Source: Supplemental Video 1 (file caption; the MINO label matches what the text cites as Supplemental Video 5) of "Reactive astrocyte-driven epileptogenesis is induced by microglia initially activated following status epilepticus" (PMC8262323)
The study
The authors induce status epilepticus (SE, a prolonged seizure) in 8-week-old male mice with pilocarpine, and test what microglia and astrocytes do in the following weeks.

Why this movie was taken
It compares astrocytes in acute hippocampal slices (CA1 stratum radiatum) under three conditions, side by side: Cont (control), D27 (probably 27 days after SE) and MINO D32 (probably 32 days after SE, with minocycline, a drug used to inhibit microglia, injected 1 h after SE and on the next 2 days). Astrocytes most likely express the calcium sensor GCaMP3 (Glast-CreERT2 flx-GCaMP3 mice); grey signal is brighter when calcium rises. Two-photon imaging, 40x lens, about 32°C. Scale bar 20 µm. No clock is printed and the frame interval is not stated.

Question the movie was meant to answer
How does calcium activity in astrocytes, in size and frequency, compare between the three conditions?

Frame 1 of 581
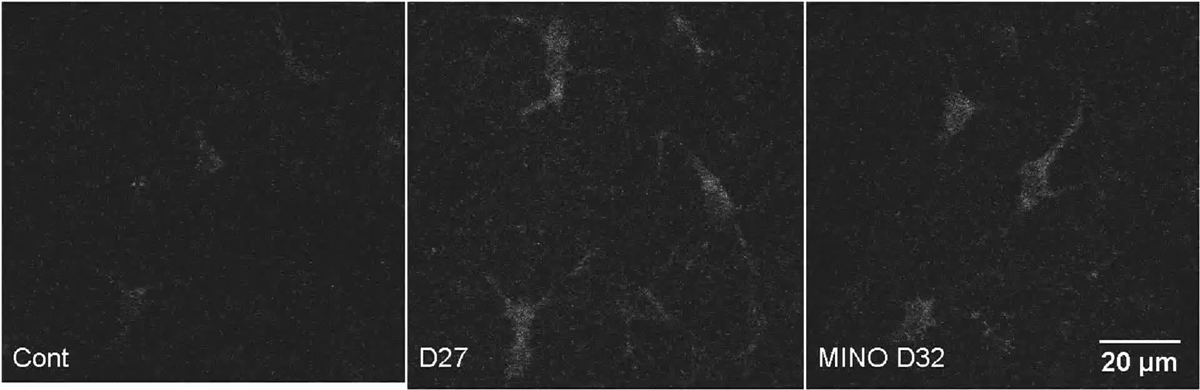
The astrocytes here come from CA1 stratum radiatum, where their fine branches wrap the synapses made by Schaffer collaterals onto pyramidal cell dendrites, clearing glutamate and potassium, while their endfeet contact blood vessels. They do not fire action potentials; their excitable signal is calcium. In other work, transmitters and ATP act on Gq-coupled receptors, IP3 opens IP3R2 channels on the endoplasmic reticulum, and the released calcium may stay in a small branch or spread through the whole cell. GCaMP3 reports those rises. The experiment asks whether astrocytes weeks after status epilepticus signal more strongly or more often, and whether early minocycline, by restraining microglia, changes that later state.

At this moment the astrocytes look mostly at rest: somata and main branches carry faint GCaMP3 signal, and the fine arbor is almost lost in noise. Control cells barely rise above background. At D27, several somata and thick, long processes stand out, which would fit reactive hypertrophy, and minocycline-treated tissue shows a few distinct somata, one with a clear process. These differences could reflect resting calcium, but also sensor expression, cell depth or laser power, so one frame cannot tell which slice is more active. That needs transients over time.

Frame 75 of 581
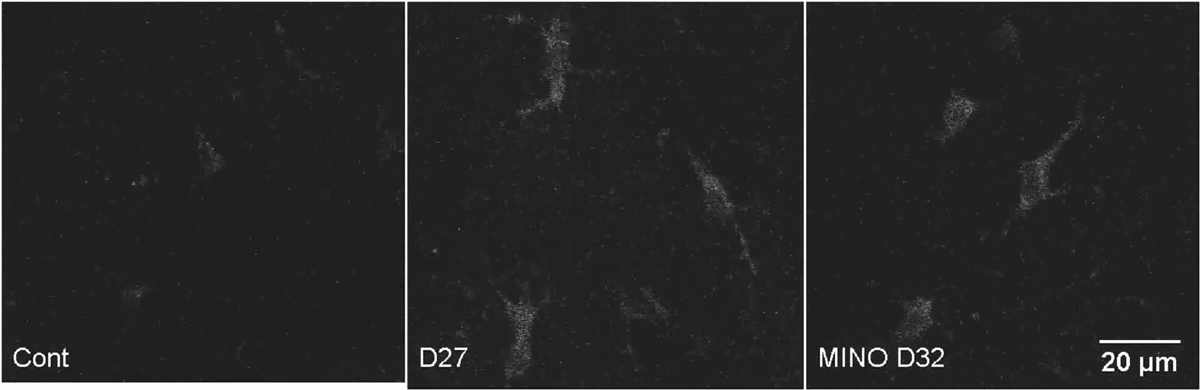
The post-SE astrocytes have now produced real calcium transients on two scales. Early on, top branches of the upper thick-branched D27 astrocyte and the branch point of a smaller D27 cell brightened and faded while the thick trunks stayed steady, local events that probably reflect calcium release or entry confined to those branches. Next, the elongated D27 astrocyte raised calcium along its whole length. Fine arbor at the far end of one long process brightened first, then the soma and that process rose together, and the hooked end of the opposite process followed about 15 frames later, as the soma began to decline. This order fits a wave carried across the cell by IP3 receptors, probably started in fine arbor, although the arbor could belong to a neighbour. By now the cell is almost back to rest, as expected once pumps return calcium to the endoplasmic reticulum or export it. A process of another D27 cell also flared near the end of the soma's decline, so the tissue did not fire as one wave.

Control astrocytes showed no clear transient. In minocycline tissue a peripheral patch of arbor brightened for about 15 frames while the visible somata stayed steady, so their resting signal does not by itself mean activity. This interval is too short to compare frequencies.

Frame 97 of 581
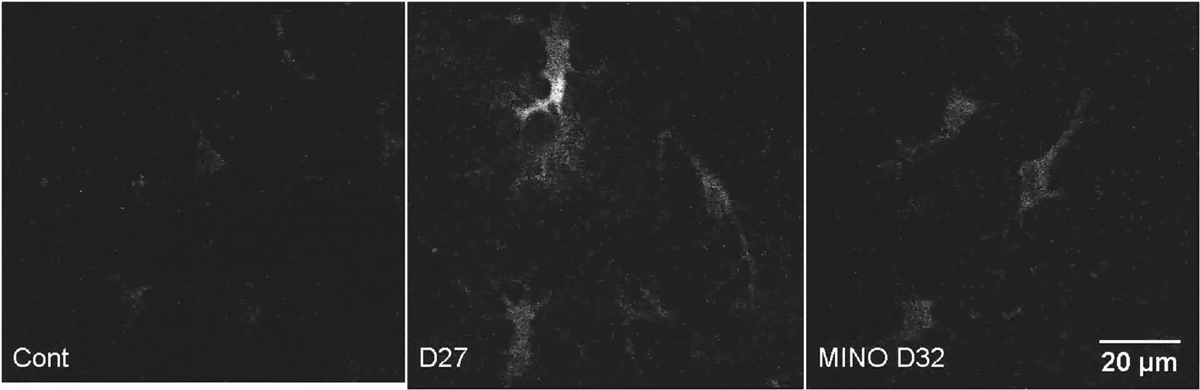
One of the D27 astrocytes that had stayed quiet, a thick-branched cell, now generates a large calcium transient that starts in its periphery. Its previously invisible fine arbor brightens first in faint patches, then the thin branch linking it to the main trunk lights up, and finally the nearest trunk and a side branch flare far above rest while the far trunk lags. This inward order suggests calcium release began in fine processes near synapses and was amplified through IP3 receptors in the thicker branches, where more endoplasmic reticulum lies. Separate inputs to each part could also explain it. The active branches partly border a dark round profile about 10 µm wide, perhaps an unlabelled cell body or vessel.

Minocycline-treated astrocytes are not silent either: the end of one long process brightened and faded, and another cell's process is now visible, with little change in either soma. Control astrocytes show no clear transient.

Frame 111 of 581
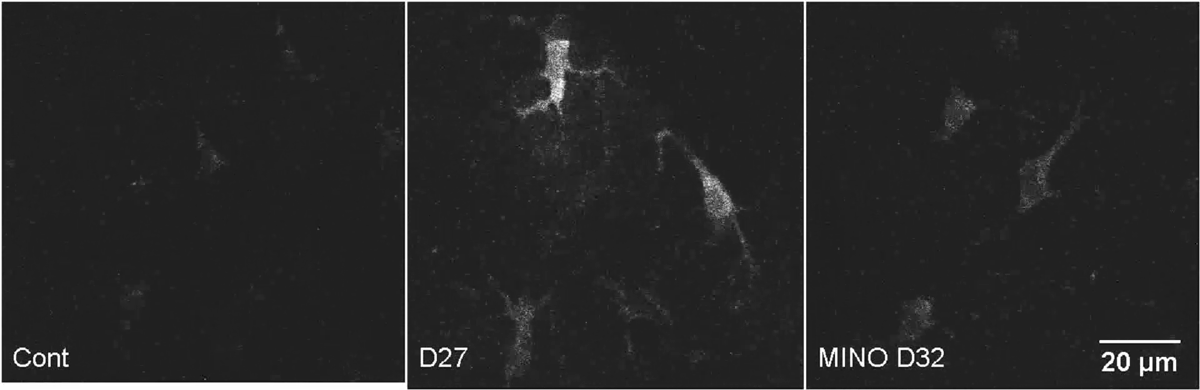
The D27 thick-branched astrocyte's transient has now gone from its periphery to the whole trunk and out again: the lagging far trunk catches up, then a second side branch lights from its base toward its fine twigs. This outward leg supports regenerative release along the branches. The fine arbor fades while the trunk is still bright, probably because thin processes, with more membrane per volume, clear calcium faster.

The elongated D27 astrocyte begins a second transient, this time from its other end: the hooked far end of one process brightens first, then its shaft, and finally the soma. So calcium can enter this soma from either side. That hooked end lies near the active neighbour's territory, so ATP or gap-junction signalling could have triggered it, but chance or shared input is equally possible. A smaller D27 cell's process also flares briefly.

In minocycline tissue, the newly visible process fades while its soma stays steady, a branch-confined event. Control astrocyte somata remain quiet.

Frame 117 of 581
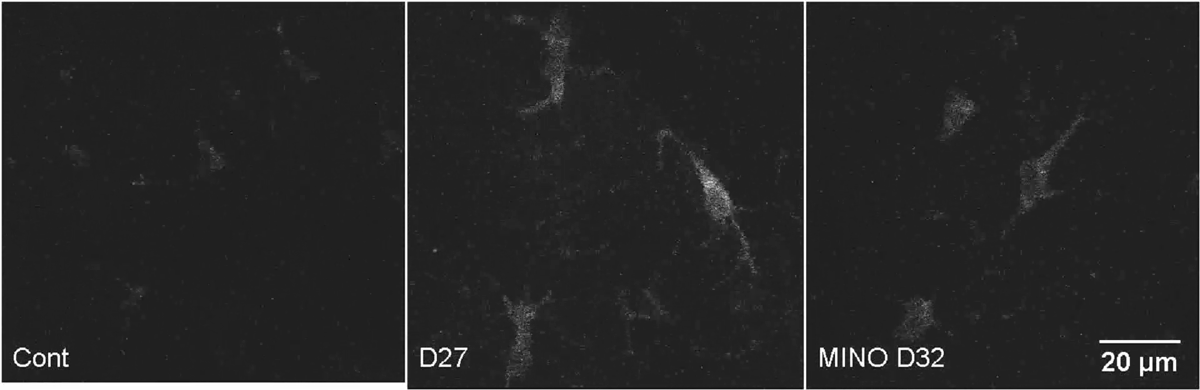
The two active D27 astrocytes are now at different phases of their transients. The thick-branched cell is recovering: its trunk drops steeply at first and then more slowly, while the fine arbor and the thin side branch sink almost into background. The lower trunk and the stouter side branch stay visible longest, which fits the earlier idea that thin processes clear calcium faster, though dim thin branches also reach the noise sooner. Probably SERCA pumps refill the endoplasmic reticulum and membrane pumps export the rest.

The elongated cell continues its transient. Calcium fills the soma from the side of the hooked process, peaks about midway through, then begins to fall, while the opposite process brightens along its length a few frames behind the soma. The wave therefore probably crosses the soma. The other D27 cells do not join in, arguing against a tissue-wide wave.

In control tissue, a small patch beside the central cell brightens late in the interval, most likely local calcium release in fine arbor, while the control somata stay at rest. Minocycline somata remain steady.

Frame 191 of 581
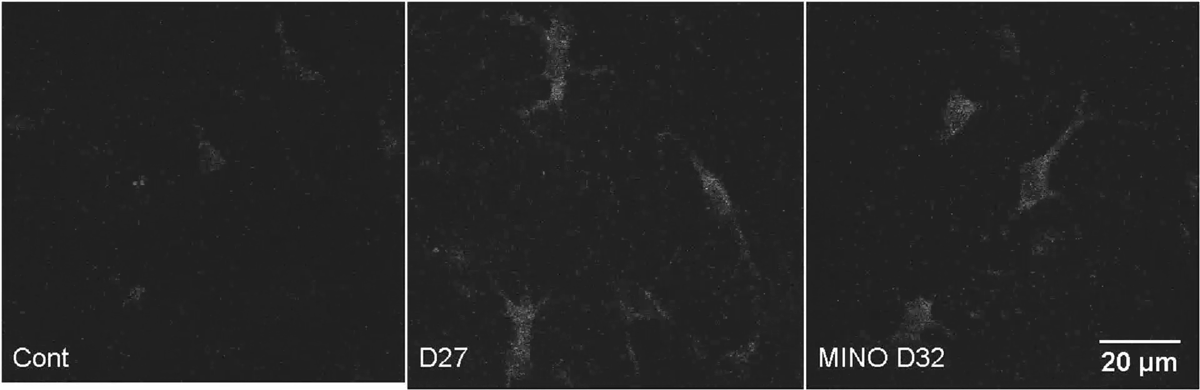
The D27 astrocytes now signal mainly in separate compartments instead of through whole cells. The elongated cell's soma drops steeply to a dim plateau, ending its second wave. Meanwhile a branch of the other thick-branched cell and an isolated stretch of process near the smaller cell brighten; the smaller cell's processes follow. Next, the arbor below the trunk of the previously active thick-branched cell lights up and fades, with little change in the trunk. Fine branches can therefore signal again soon after a large transient, but this release probably stays below the threshold for regenerative spread, or the trunk's stores are still refilling. At the end, faint signal appears beyond the elongated cell's opposite process.

In minocycline tissue, a patch of fine arbor beside the central astrocyte flares and disappears while its soma stays steady, so local signalling persists there.

Control somata remain quiet. The small control patch fades within about ten frames, whereas the fixed specks nearby, more likely granules, never change, so the patch was a brief local event.

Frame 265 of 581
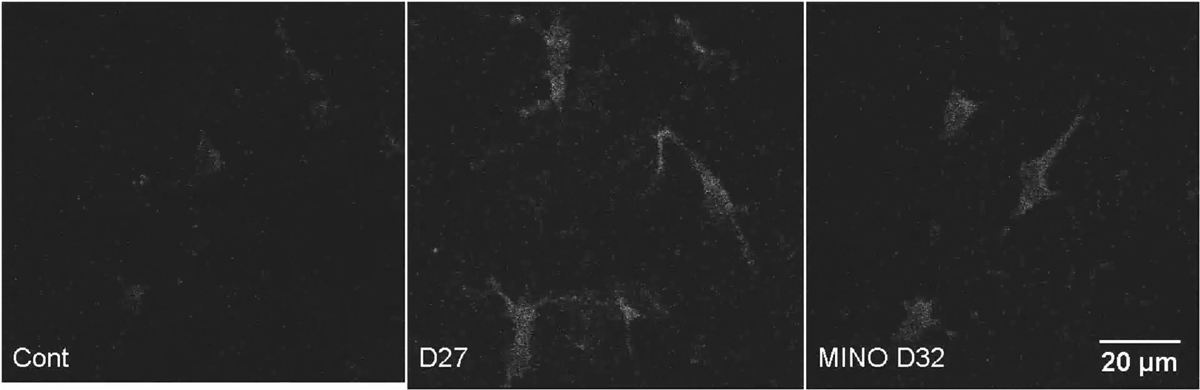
The D27 astrocytes keep signalling in sequence, and calcium activity now reaches from one cell toward another. Beside the lower thick-branched cell, a short stretch of branch flares and fades. A diffuse patch of fine arbor farther out then brightens, followed by a spot nearer the upper thick-branched cell, with both trunks nearly steady. Next, the near half of a thin process toward the smaller cell lights up; as it dims, the smaller cell's branch point flares. This order fits regenerative release along the process, perhaps passing IP3 or calcium through gap junctions, but separate triggers or one cell's branching could look the same.

The elongated cell's hooked end flares again, with little soma change so far. Its repeated activation suggests a favoured initiation site, perhaps with strong synaptic input or sensitive stores. A separate process nearby also brightens.

In minocycline tissue, the central astrocyte activates both its lower process and the twigs at the end of its long upper process at about the same time, yet its soma stays steady, so two branch events together still fail to recruit it. In control tissue, a patch of fine arbor beside the uppermost cell brightens for about 40 frames and fades, a slow local event without any somatic response.

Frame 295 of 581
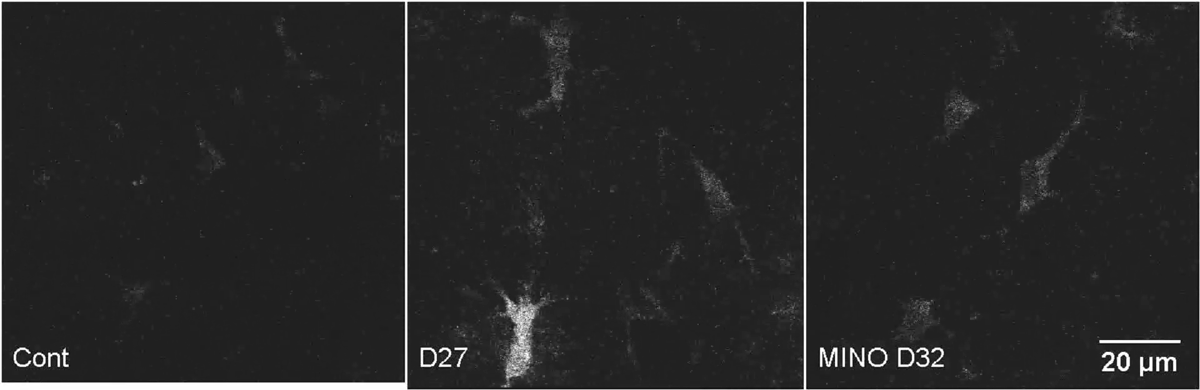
The lower thick-branched D27 astrocyte, whose earlier activity stayed in its branches, now fires its first large transient. A patch of fine arbor above it brightens, and its trunk starts to rise near the lower end. The whole trunk and the bases of several branches then flare far above rest. Local release has probably crossed the threshold for IP3-receptor amplification, but the arbor patch need not be the trigger, since the trunk's early rise is at the opposite end.

Before this, the elongated cell completes its third transient: calcium passes from the hooked end to the near shaft and soma, then returns almost to rest. This second sequence from the hook strengthens the idea of a favoured initiation site. As it recovers, a short process between it and the smaller cell brightens and fades alone.

In minocycline tissue, a peripheral patch of arbor brightens and stays up, while the visible somata hold steady. In control tissue, the arbor patch beside the uppermost cell brightens a second time and fades, so this small territory signals repeatedly while the control somata stay at rest.

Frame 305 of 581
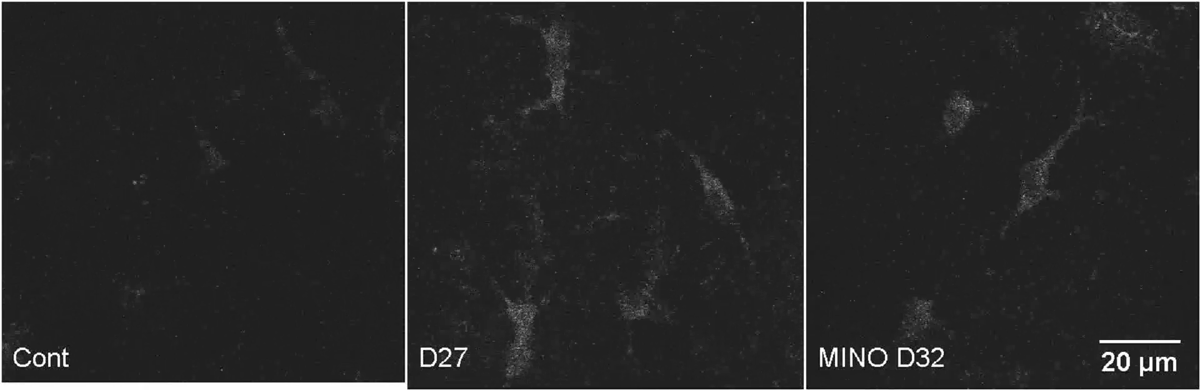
The lower thick-branched D27 astrocyte clears its calcium in two phases. Its trunk holds near peak briefly, drops steeply, then declines slowly toward its resting level, much as the upper thick-branched cell did. As the trunk falls, faint signal fills the branch linking it to the arbor patch above, while that patch weakens. Calcium may therefore have spread outward along this branch, although the rise is small and a separate local release would look similar.

The smaller D27 astrocyte then activates from its periphery. Its ascending process brightens first, and its branch point begins to flare after that. This inward order suggests that fine processes start release and the junction integrates it. The timing, after its neighbour's large transient, would allow ATP or gap-junction relay, but no continuous path is visible. A short process between the cells also brightens.

In minocycline tissue, the peripheral arbor patch stays elevated and resolves into branches; the somata remain steady. In control tissue, the arbor patch beside the uppermost cell rises a third time and a separate patch of arbor flares briefly far from any visible soma, again with no somatic response.

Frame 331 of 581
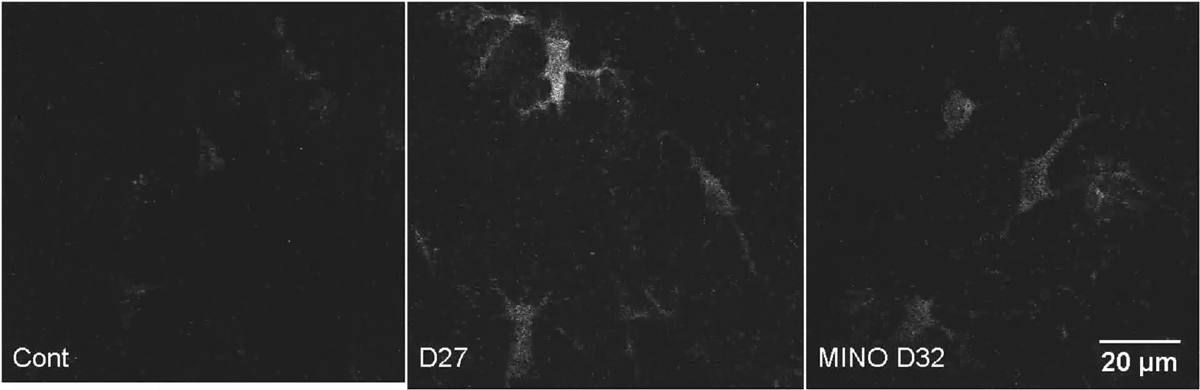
The upper thick-branched D27 astrocyte launches a second large transient, again from its periphery. Distal arbor on one side of the cell brightens first, then branches at its top end on the other side and the inner side branch next to that arbor, all while the trunk is still near rest; the trunk then flares along its length. Release is therefore converging from at least two parts of the arbor. The abrupt trunk rise fits IP3-receptor amplification once branch release passes threshold, and shows that its stores have refilled enough for another whole-cell response.

Just before, the smaller D27 cell's event travels through it: the ascending process fades as the branch point peaks, then the descending process lights up as the branch point dims. The junction therefore probably relays calcium onward as well as integrating it. The elongated and lower thick-branched cells stay near rest, so activity remains unsynchronised.

In minocycline tissue, the long-lasting peripheral patch fades. Faint arbor appears beside the central astrocyte, then a stronger branched patch on its other side, with the soma steady; the patch could belong to a neighbour. In control tissue, the arbor patch beside the uppermost cell fades and begins to rise again, with the somata at rest.

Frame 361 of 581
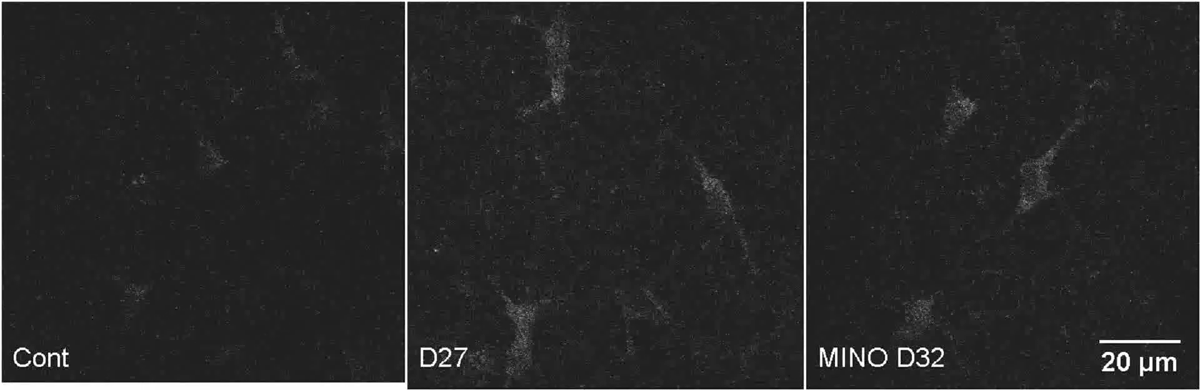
The upper thick-branched D27 astrocyte's second large transient now sweeps from its top end down the trunk and out into the opposite arbor. The top branches fade while the lower trunk and lower side branch reach their peak. Fine arbor below the trunk then lights up at successively greater distances, more than 20 µm out, ending as a small patch that lingers after the nearer arbor has dimmed. This moving front favours regenerative IP3-receptor release within the cell over separate inputs. The farthest patch could belong to a neighbour, reached through gap junctions or ATP, but the lower thick-branched cell's trunk shows no large response. The upper trunk falls steeply, then slowly, repeating its earlier recovery as pumps probably clear calcium.

Minocycline-treated tissue produces its first clear somatic transient: the lowest soma rises and returns over about 25 frames. Arbor beside it is already active and fading when the soma rises, which would fit calcium moving inward, though that arbor may belong to a neighbour. The branched patch beside the central astrocyte fades, and that cell's soma stays steady. In control tissue, the arbor patch beside the uppermost cell stays elevated; the somata remain at rest.

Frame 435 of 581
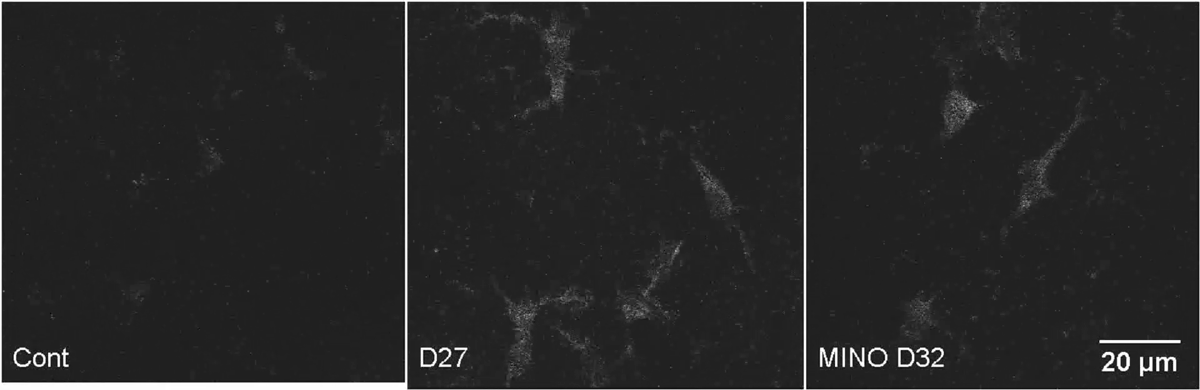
The central control astrocyte now produces its first clear somatic transient, and it starts in a process: the short process brightens from its outer part about five frames before the soma, which then flares and recovers within about ten frames. Inward recruitment of the soma by a branch is therefore not unique to post-SE cells. Later, arbor just above this cell brightens for about 25 frames without its soma.

In D27 tissue, the lower thick-branched astrocyte first activates one long, thin branch while its trunk stays near rest, again suggesting release below the threshold for whole-cell amplification. Later, the smaller astrocyte's branch point and ascending process flare, and a few frames afterwards a different branch of the thick-branched cell brightens toward it, along with a process between them. The order would fit relay from the smaller cell through ATP or gap junctions, but shared synaptic input could do the same. The upper cell's top branch also brightens.

In minocycline tissue, the central astrocyte's long process brightens with little somatic change, and the arbor beside it flares again later. By the end, arbor above the upper soma and the process leading down from it brighten before that soma starts to rise, so branch activity there is probably recruiting the cell body.

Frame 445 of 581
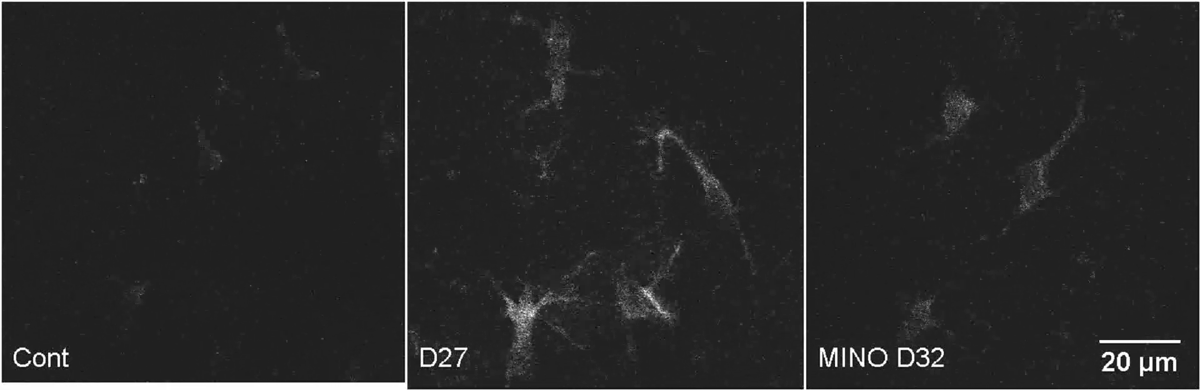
Three D27 astrocytes now activate almost together, the closest to coordinated firing so far. In the lower thick-branched cell, the branch toward its neighbour is already active and a second, oblique branch lights up before the upper trunk flares where they join. Converging branch calcium probably pushes IP3-receptor release past threshold there. In the smaller cell, the branch point brightens further, then a short oblique process beside it flares with surrounding arbor, while the descending process that carried its earlier event stays dark; the junction may therefore send calcium into different arms on different occasions. The elongated cell starts a fourth transient at its hooked end, which fills the shaft and approaches the soma, further supporting a favoured initiation site. Shared synaptic input, ATP or gap junctions could align these cells, as could chance; the upper thick-branched trunk stays steady while only arbor below it brightens.

Minocycline-treated tissue produces a large somatic transient: the upper soma, recruited after the arbor above it, peaks at a rise similar in absolute brightness to a control or elongated D27 soma, then a process on its other side brightens slightly later, and both decline. Calcium probably crossed this soma, so whole-cell signalling persists there. Control astrocytes show no clear new transient.

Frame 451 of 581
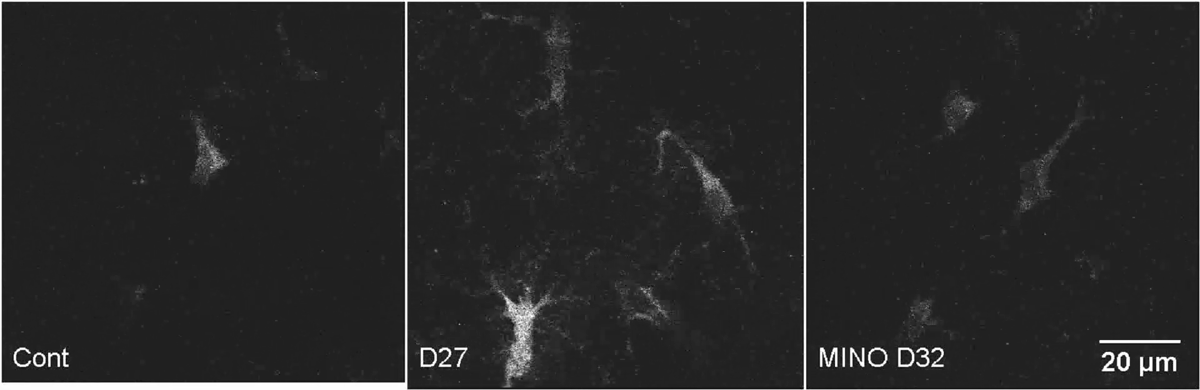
The lower thick-branched D27 astrocyte carries calcium down from its branch junction until the whole visible trunk nears peak. Meanwhile, the branch toward its neighbour and the oblique branch fade, so the trunk probably sustains its own IP3-receptor release after branch input wanes; branches on its other side and fine arbor above the junction now brighten, which fits outward spread. The elongated cell repeats its inward sequence: the hooked end dims as the soma fills, but the opposite process remains faint. In the smaller cell, the short oblique and ascending processes decline together while a short curved process at its base stays visible, suggesting different clearance or a late local release. Arbor below the upper thick-branched cell becomes diffuse and fades without recruiting its trunk.

The central control astrocyte fires a second clear transient. Its soma and short process rise abruptly together late in this interval, with no resolved branch precursor, although dim fine processes could hide one. Large somatic responses are thus available to control astrocytes too; their lower activity here is not an inability to fire.

In minocycline tissue, the upper soma continues its recovery and the central soma shows no new transient.

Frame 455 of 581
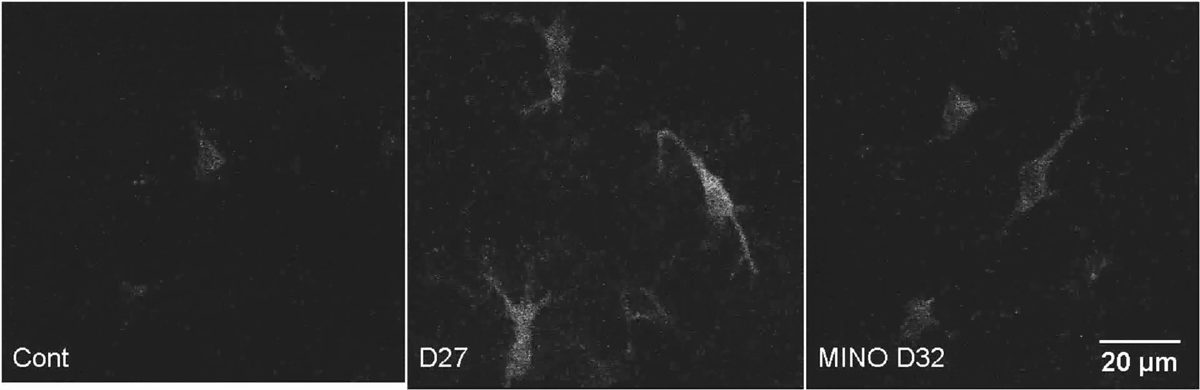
The elongated D27 astrocyte carries its fourth transient past the soma. The soma climbs to its brightest so far in this event while the opposite process, faint before, lights up along its length as the end of the hook's downturned limb dims. This completes a path from hooked end to far process, supporting the earlier idea that calcium waves cross the soma, probably by regenerative IP3-receptor release.

Its lower thick-branched neighbour is recovering. The trunk falls well below peak, and the thin branch toward the smaller cell, faintly visible at first, sinks into background before the trunk does, consistent with faster clearance in thin processes. The smaller cell's processes, including the short curved one, decline to a dim outline. The three nearly synchronous D27 cells therefore end their responses on different schedules, so each probably sets its own spread and clearance.

The central control astrocyte returns almost to rest, making its second transient brief. Minocycline somata hold near rest; a small peripheral patch flickers, too weak to call an event.

